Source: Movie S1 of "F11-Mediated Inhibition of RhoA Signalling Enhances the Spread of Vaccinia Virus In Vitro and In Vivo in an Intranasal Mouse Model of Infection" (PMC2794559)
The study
The authors infect confluent monolayers of BS-C-1 cells (monkey kidney line) with vaccinia virus and film them live under agarose. They compare the wild-type Western Reserve (WR) strain with recombinant viruses that lack F11 or carry an F11 mutant deficient in binding RhoA, to test what F11 does during infection.

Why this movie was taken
It is the wild-type WR case of that comparison. The virus encodes YFP-A3, a fluorescently tagged abundant viral core protein, so infected cells become bright once they express it. Left panel: phase image of the monolayer. Right panel: YFP-A3 fluorescence, presented as the same field in grey levels. 5x objective; no scale bar. Filming starts when the first YFP-positive cell is detected, about 8 h after infection, and covers 48 h. Images were collected every 10 min; the file has 73 frames, so about 40 min apart if evenly sampled. The clock shows hours:minutes and reads 00:00 in both the first and last frames, apparently because it restarts every 24 h.

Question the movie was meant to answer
Where and when does the viral signal appear in the monolayer over time, and what, if anything, happens to the cells' shape, position and contacts?

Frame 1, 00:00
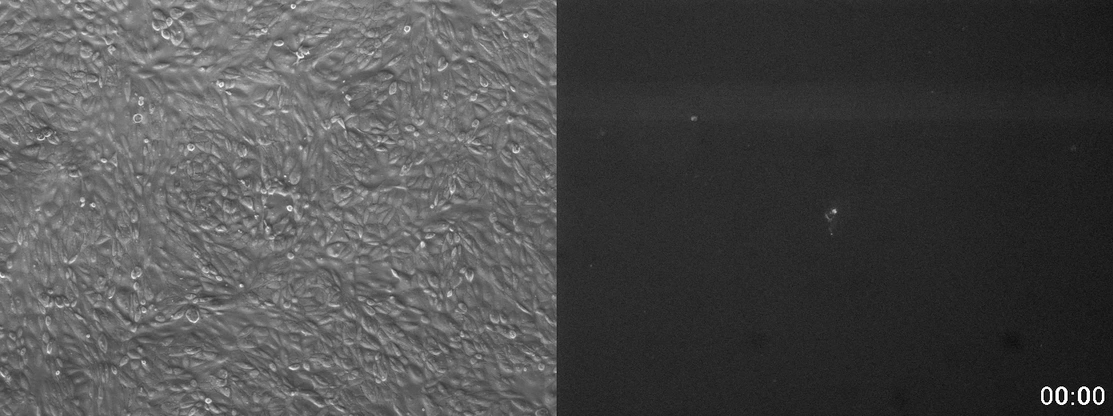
The system is a confluent sheet of BS-C-1 kidney epithelial cells carrying a sparse vaccinia infection under agarose, which limits long-range drift of released virus and favours spread between neighbours. Vaccinia replicates in cytoplasmic factories. A3 is a core protein made late, after viral DNA replication, so YFP-A3 marks cells already building virions and lags behind viral entry. From other work, new virions travel along microtubules to the surface, where actin tails can propel them toward adjacent cells. RhoA normally helps control contractility, cortical actin and adhesion. F11 binds RhoA, so the wild-type virus tests how infection spreads and how cells behave when that interaction is intact.

The infection has already broken contacts at one site: a smooth, cell-free opening about two cells wide lies in the middle of the sheet, edged by rounded, refractile cells. Late expression is confined to one flat cell at the edge of this opening, whose YFP-A3 partly encircles its nucleus, with a speck just beside it; this is probably the founding infection. The rounded neighbours are still dark, so they may be at an earlier stage of infection or responding to the founder. Elsewhere the monolayer is intact, with spindle-shaped cells packed in swirling, locally aligned streams and scattered rounded cells that could be dividing, loosely attached or dying. A fainter isolated spot sits on one such rounded cell and could be a second infection or an autofluorescent dying cell.

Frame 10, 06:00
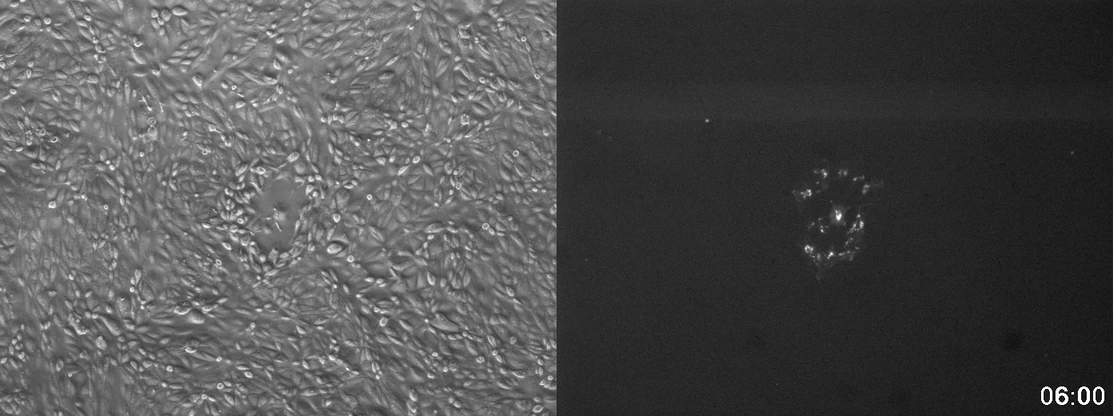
The founding infection has become a small plaque: cells around the existing opening lose their flat contacts, round up and withdraw outward, so the clearing grows several-fold in six hours, fastest in the first three. At 01:20 YFP-A3 is still confined to the founder site; late expression then appears in patches around the rim from about 02:00, forming a nearly complete ring by 05:20. Rim cells therefore round and retract before, or as, they make detectable core protein, pointing to an early viral effect. F11 is a candidate, since it is made early. In HeLa cells it is required for contraction within a few hours of infection, but through RhoC and ROCK and not RhoA; its block of RhoA signalling comes later, at about 8 h, and promotes migration (PMC5425256). This movie alone cannot show either. Crowding at the rim favours retraction or migration over simple lysis, though some cells may have detached.

The rim lit up too soon for a full infection cycle, so those neighbours were probably infected before filming. The founder cell does not leave with them: it stays inside the gap and changes in place from a flat cell with YFP-A3 around its nucleus to a compact, bright one. The isolated spot has seeded no spread, weakening the second-infection reading. Distant YFP-negative cells also look more refractile, so rounding alone does not mark infection.

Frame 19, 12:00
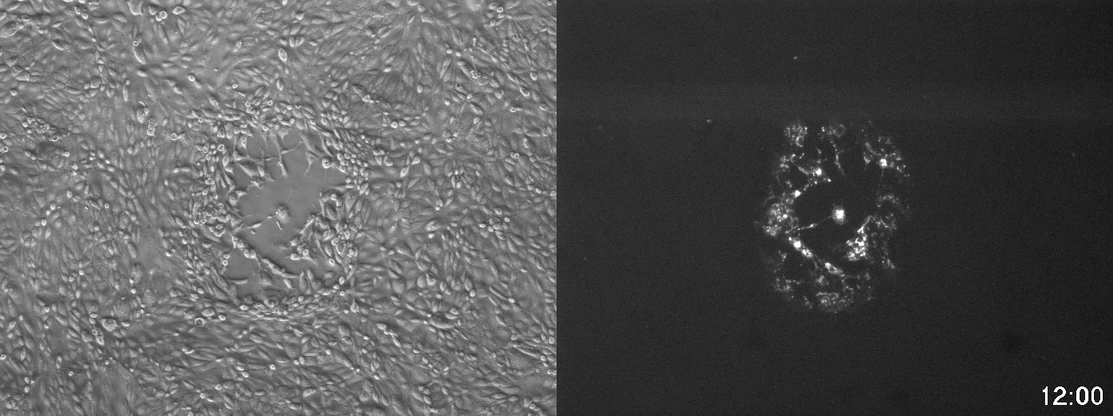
The infection is now spreading outward through successive rows of cells, and the plaque grows fairly steadily on all sides. By 12:00 the YFP-A3 ring is well over half again as wide as at 06:00. Its outer cells are dim and speckled while many inner ones are brighter, an age gradient expected if virus passes from cell to cell, though infections begun before filming may still contribute.

Contacts break unevenly. From about 08:00 the gap becomes lobed, and by 12:00 pockets have opened behind chains of bright cells that stayed put, so the earlier picture of the whole rim withdrawing outward was too simple. The central founder remains anchored, joined to the rim by a thin YFP-A3-positive strand, probably a cell process that stretched or failed to retract. Reduced RhoA-driven contractility through F11 could favour such tails, but this movie cannot test that. The distant monolayer stays confluent and the isolated spot still seeds nothing, but a second small YFP-A3 spot appears at 12:00 a few cells beyond the ring, where the sheet still looks flat; it could be a new focus.

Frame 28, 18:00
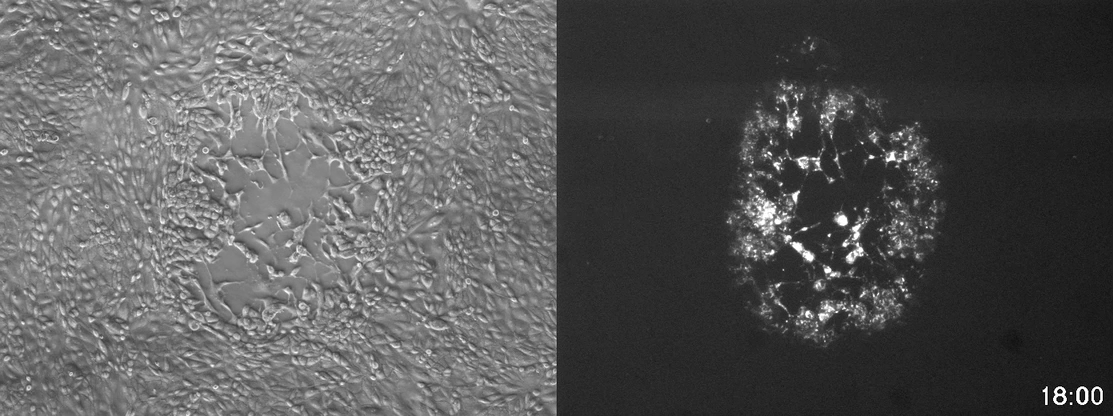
The infection keeps moving outward row by row, and the YFP-A3-positive zone is nearly half again as wide as at 12:00. Cells recruited earlier brighten, especially in one dense flank, as core protein accumulates. Many rim cells now bunch into tight, rounded clusters, while inner cells remain anchored as stretched, branching processes. The clearing thus grows mainly by opening new pockets between these stragglers. The strand to the central founder separates between 16:00 and 17:20, leaving a shorter stub on the rim side, so its adhesion or cytoskeletal support probably failed.

A satellite focus emerges just beyond the plaque from the spot first seen at 12:00: YFP-A3 spreads from it to several cells after about 16:00, and by 18:00 neighbouring cells are rounded. It may be a slower second infection or locally released virus. The isolated spot present since the start is different: it sits on a rounded cell, stays unchanged and still seeds nothing, so it is more likely debris or an autofluorescent cell. Rounded cells with little YFP-A3 now bridge the satellite to the plaque, again suggesting that shape change can precede detectable late expression.

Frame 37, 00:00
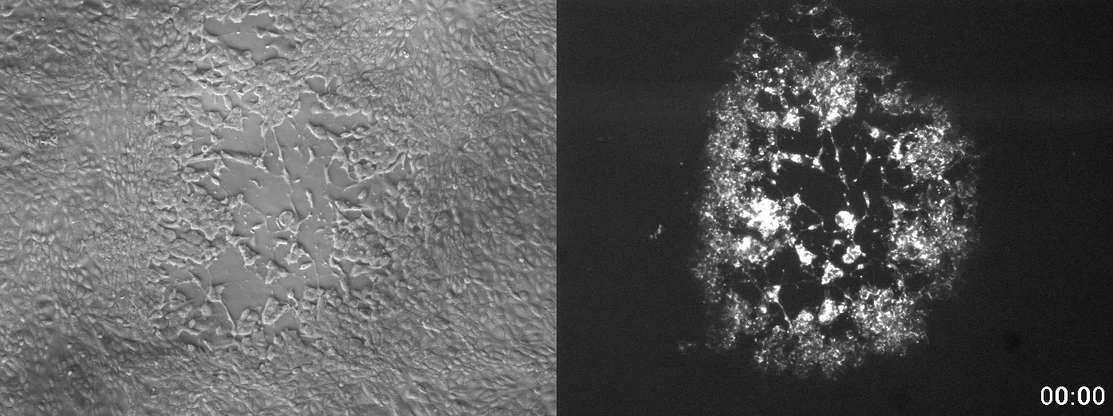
The infection front now outpaces cell clearing, so a thicker band of infected cells surrounds a central gap that has changed little. By 24 h of filming (the clock has restarted), the YFP-A3 zone is about a third wider than at 18:00, advancing at a similar absolute pace as more flank cells fill with core protein. Its finely speckled outer margin includes, on some sides, cells that are still packed together without gaps, so loss of contacts does not always precede detectable late expression.

The satellite opens its own clearing from about 20:00 while infected cells fill the space between it and the main plaque, and the two merge. This confirms it as a productive infection. Two more small foci light up beyond one flank around 20:00; by 24 h the nearer has almost met the front and the other has become a small irregular patch. They may come from released virus. The rounded flank cells become irregular clumps and branching cells; some may have respread, as vaccinia-infected HeLa cells do after their early contraction (PMC5425256), though softer phase focus limits this reading. Anchored cells and thin, beaded processes still span the gap, so extensive infection has not brought wholesale detachment.

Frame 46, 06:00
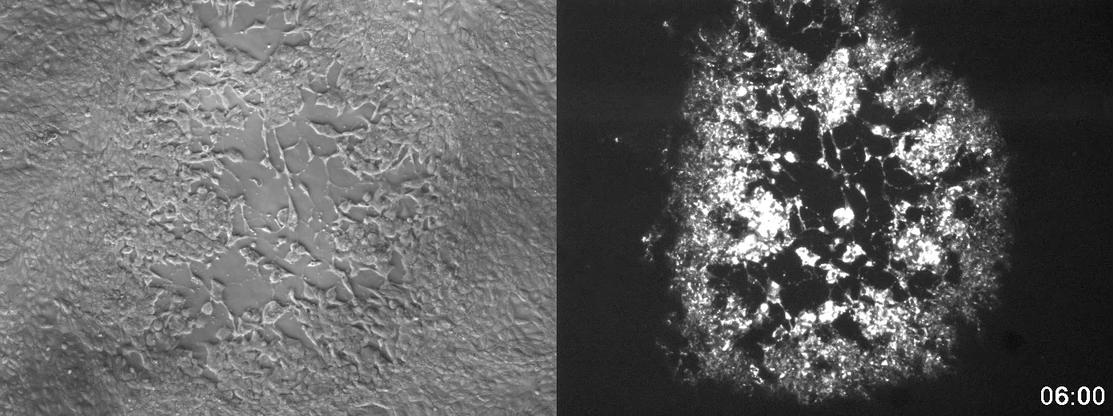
The infection keeps advancing at a fairly constant radial pace, about two to three cell breadths in six hours on the flank without satellites. That is one row every two to three hours, too quick for each row to finish making virus before the next is infected, since this strain needs 5-6 h to produce new virions (PMC3709573). In other work, cells early in infection repel incoming virions on actin tails, passing them on to uninfected cells, and this drives such fast spread (PMC3709573); it probably acts here but cannot be seen. In six hours the YFP-A3 zone widens by about a fifth, and its upper edge now leaves the field. The flanks fill with brighter signal while the margin stays dim and speckled. Of the two foci that lit up around 20:00, one merges with the front and the other spreads to a cluster of cells almost touching it, so both were productive. A more distant spot brightens from about 03:20 and has not yet spread.

Loss of contacts follows the front but does not create one large hole. The satellite's clearing widens, a channel opens through the lower infected band, and the flanks loosen into small, separated cells, while outer infected cells remain crowded together. In the old gap, cells change shape yet stay tethered by beaded processes; the rounded central cell still holds on, with a tailed neighbour now lying against it. Detachment therefore remains limited, and retraction with persistent adhesion fits better than wholesale lysis. Whether F11 sustains this cannot be judged here.

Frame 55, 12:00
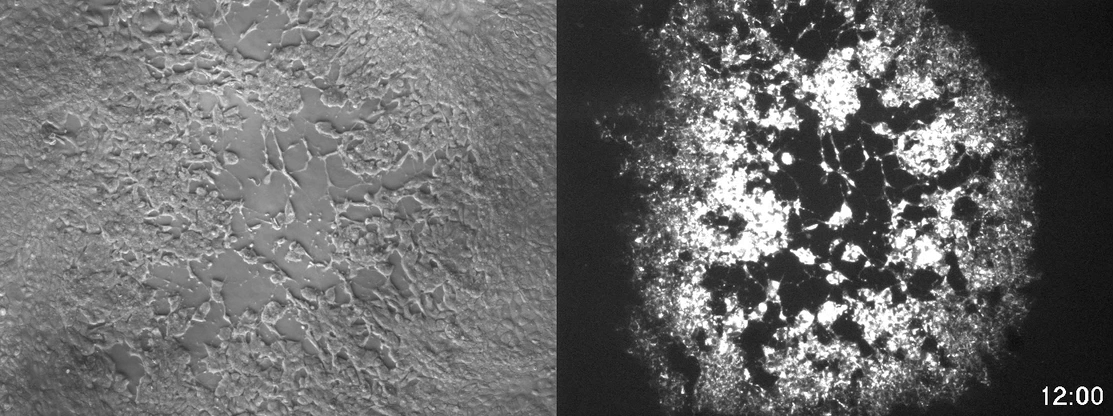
The infection is still spreading, but no longer evenly. The YFP-A3 zone widens by about a fifth again, with roughly twice the advance on the flank that had isolated spots ahead of it, and the lower edge now leaves the field too. There the front absorbs the nearer focus, while around the more distant spot small groups of cells become positive from about 08:00, and a small gap has opened among them by 10:00. That spot was therefore a productive focus too. Locally released virus seeding cells ahead of the front, on top of neighbour-to-neighbour passage, would explain the faster flank. From other work, F11 aids release by loosening cortical actin, but that is untested here.

New gaps open within the infected band, including a pocket near the lower margin already edged by dim YFP-A3-positive cells around 08:00, so contacts can fail soon after late expression begins. The old clearing grows only modestly. Its rounded central cell shrinks between about 10:00 and 12:00 against the tailed cell lying on it, so the pair now looks angular; both stay in place, suggesting they are still attached and can remodel their shape.

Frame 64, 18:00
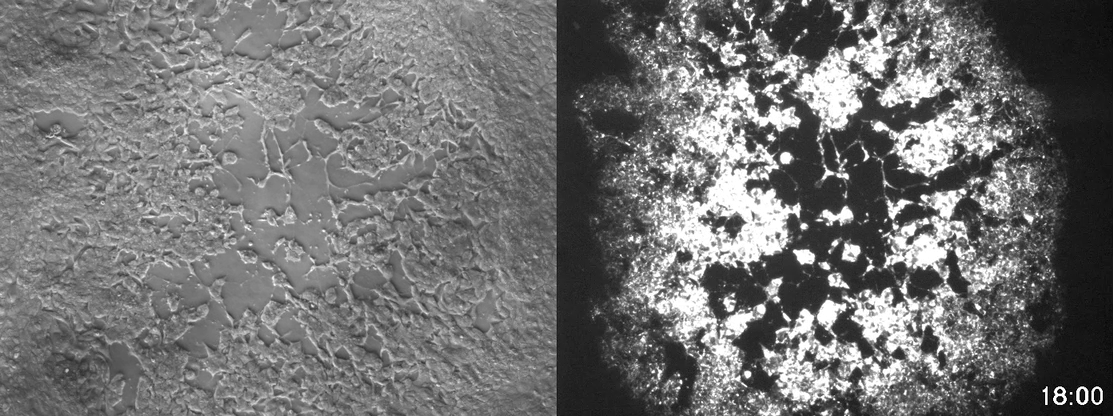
The distant satellite has become a small plaque of its own, repeating what the founder did. The gap that was already open among its cells widens to roughly twice its length and is a distinct clearing by 18:00, while dim YFP-A3 fills in around it and joins it to the main front. The gap is edged by cells making only modest core protein, and a beaded process stretches along its lower side. This again suggests that contacts fail early in infection, while some attachments persist.

Elsewhere the front advances by similar amounts on both flanks, widening the positive zone by about one ninth. The earlier lopsided spread therefore looks like a temporary gain from absorbing seeded foci. On the flank without satellites a new pocket opens among dimly positive cells close behind the front, starting at about 15:20 and clear by 18:00. A whorl of rounded cells also forms at the dim lower margin, probably another site of retraction.

Behind the front, core protein keeps accumulating and one arm of the old clearing lengthens into the opposite flank. Most of that clearing is stable, and tethered cells still span it after about 42 h of filming.

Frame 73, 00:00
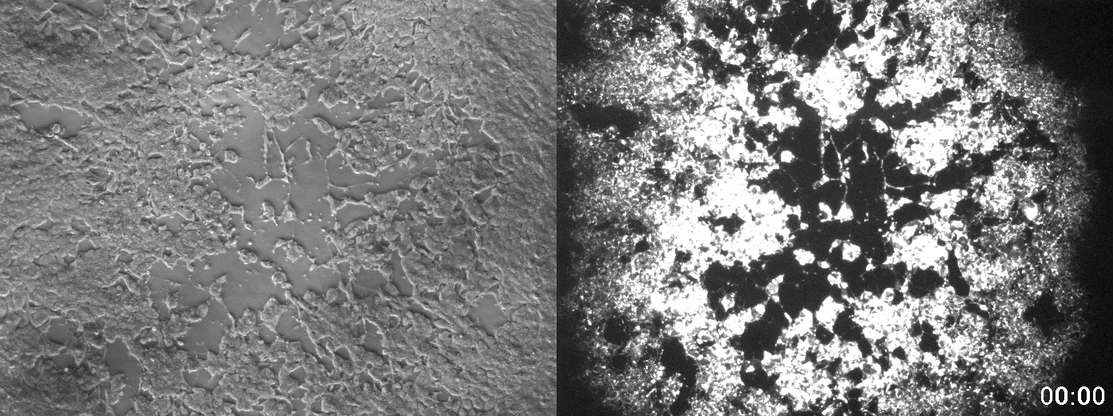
The infection keeps passing to fresh cells to the end of filming, 48 h in. The YFP-A3 zone widens by at least a tenth, about the same absolute pace as in the previous six hours, though one flank now reaches the edge of the field and cannot be measured fully. Beyond the opposite flank, the remaining YFP-negative cells still form a flat, continuous sheet.

Loss of contacts follows close behind the front. The outer satellite's gap lengthens outward. The beaded process along its lower side no longer stands out in the YFP-A3 signal from about 20:00, as the cells around it fill with core protein, but phase still shows a straight process there at 48 h, so this attachment seems to last. On the opposite flank the pocket already open at 18:00 sharpens and keeps an intact, dimly positive row of cells outside it, and the whorl I noted opens into small gaps, supporting retraction there.

The old clearing hardly changes, and tethered cells still cross it. Spread and rounding are thus durably uncoupled from wholesale detachment. Whether F11's binding to RhoA drives either requires the mutant viruses.

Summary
Vaccinia replicates in the cytoplasm and makes YFP-A3 late, so the reporter marks cells already building cores. At 0 h, the BS-C-1 sheet is intact except for one opening about two cells wide, with a single flat YFP-A3-positive founder at its edge. The clearing grows as neighbours round and withdraw, and a ring of expressing neighbours forms by about 5 h. Infection then passes outward through successive rows: relative to 12 h, the positive zone is about twice as wide at 24 h, nearly three times at 36 h and more than three times at 48 h, when it reaches a field edge. Older infected cells brighten while the margin stays dim and speckled. Satellite foci start ahead of the front, the first at 12 h, open their own gaps and merge with the plaque from about 20 to 24 h. Cells lose contacts, round, retract and sometimes branch. The first clearing expands fast until about 18 h, then only slowly, and tethered cells still cross it at 48 h. In other work, F11 drives early contraction through RhoC and ROCK, and later inhibits RhoA, which promotes migration and virus release (PMC5425256).

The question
For the wild-type virus, the movie answers where and when clearly. YFP-A3 appears at one focus (0 h), forms a ring with the founder anchored at its centre (12 h), fills a broad band (24 h), and reaches most of the field (36 and 48 h), partly by absorbing satellites. It answers the cell-behaviour part partly. Infected cells round, separate and withdraw, leaving gaps crossed by processes (0 to 48 h), while sheet beyond the front stays continuous. Without tracked cells or a membrane marker, migration, retraction and loss by detachment cannot be fully separated. This movie does not show that F11 or RhoA causes any of this. In the companion movies, plaques of the virus lacking F11 and of the F11 mutant that binds RhoA poorly have no founder gap at 0 h, keep mostly closed sheets with small gaps, and are over a quarter narrower at 48 h. That fits a role for F11, though each is one plaque.

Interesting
First, the founder gap is open, and edged by rounded dark cells, before its rim shows YFP-A3, suggesting that early viral products trigger retraction. Confidence is moderate: A3 could be present below detection, and some cells at later fronts glow while still packed together. An early-promoter reporter, with viral DNA replication blocked, would test this.

Second, the front crosses a cell row every two to three hours, although this strain needs 5-6 h to make new virions. In other work, cells early in infection repel incoming virions toward uninfected ones (PMC3709573), which could explain this pace; the movie cannot show it. The front also keeps this advance up while the old clearing grows slowly, with cells still tethered across it, so spread may not require continued clearing. Labelled adhesions and actin, plus a cell-death dye, could separate persistent attachment from cell loss.

Third, foci ahead of the front become productive and speed local advance. Locally released virus is plausible, but slow original infections could look the same, so confidence is low to moderate. Neutralising antibody should reduce such foci if released virus seeds them; a virus unable to form actin tails would test how much projection to neighbours contributes.

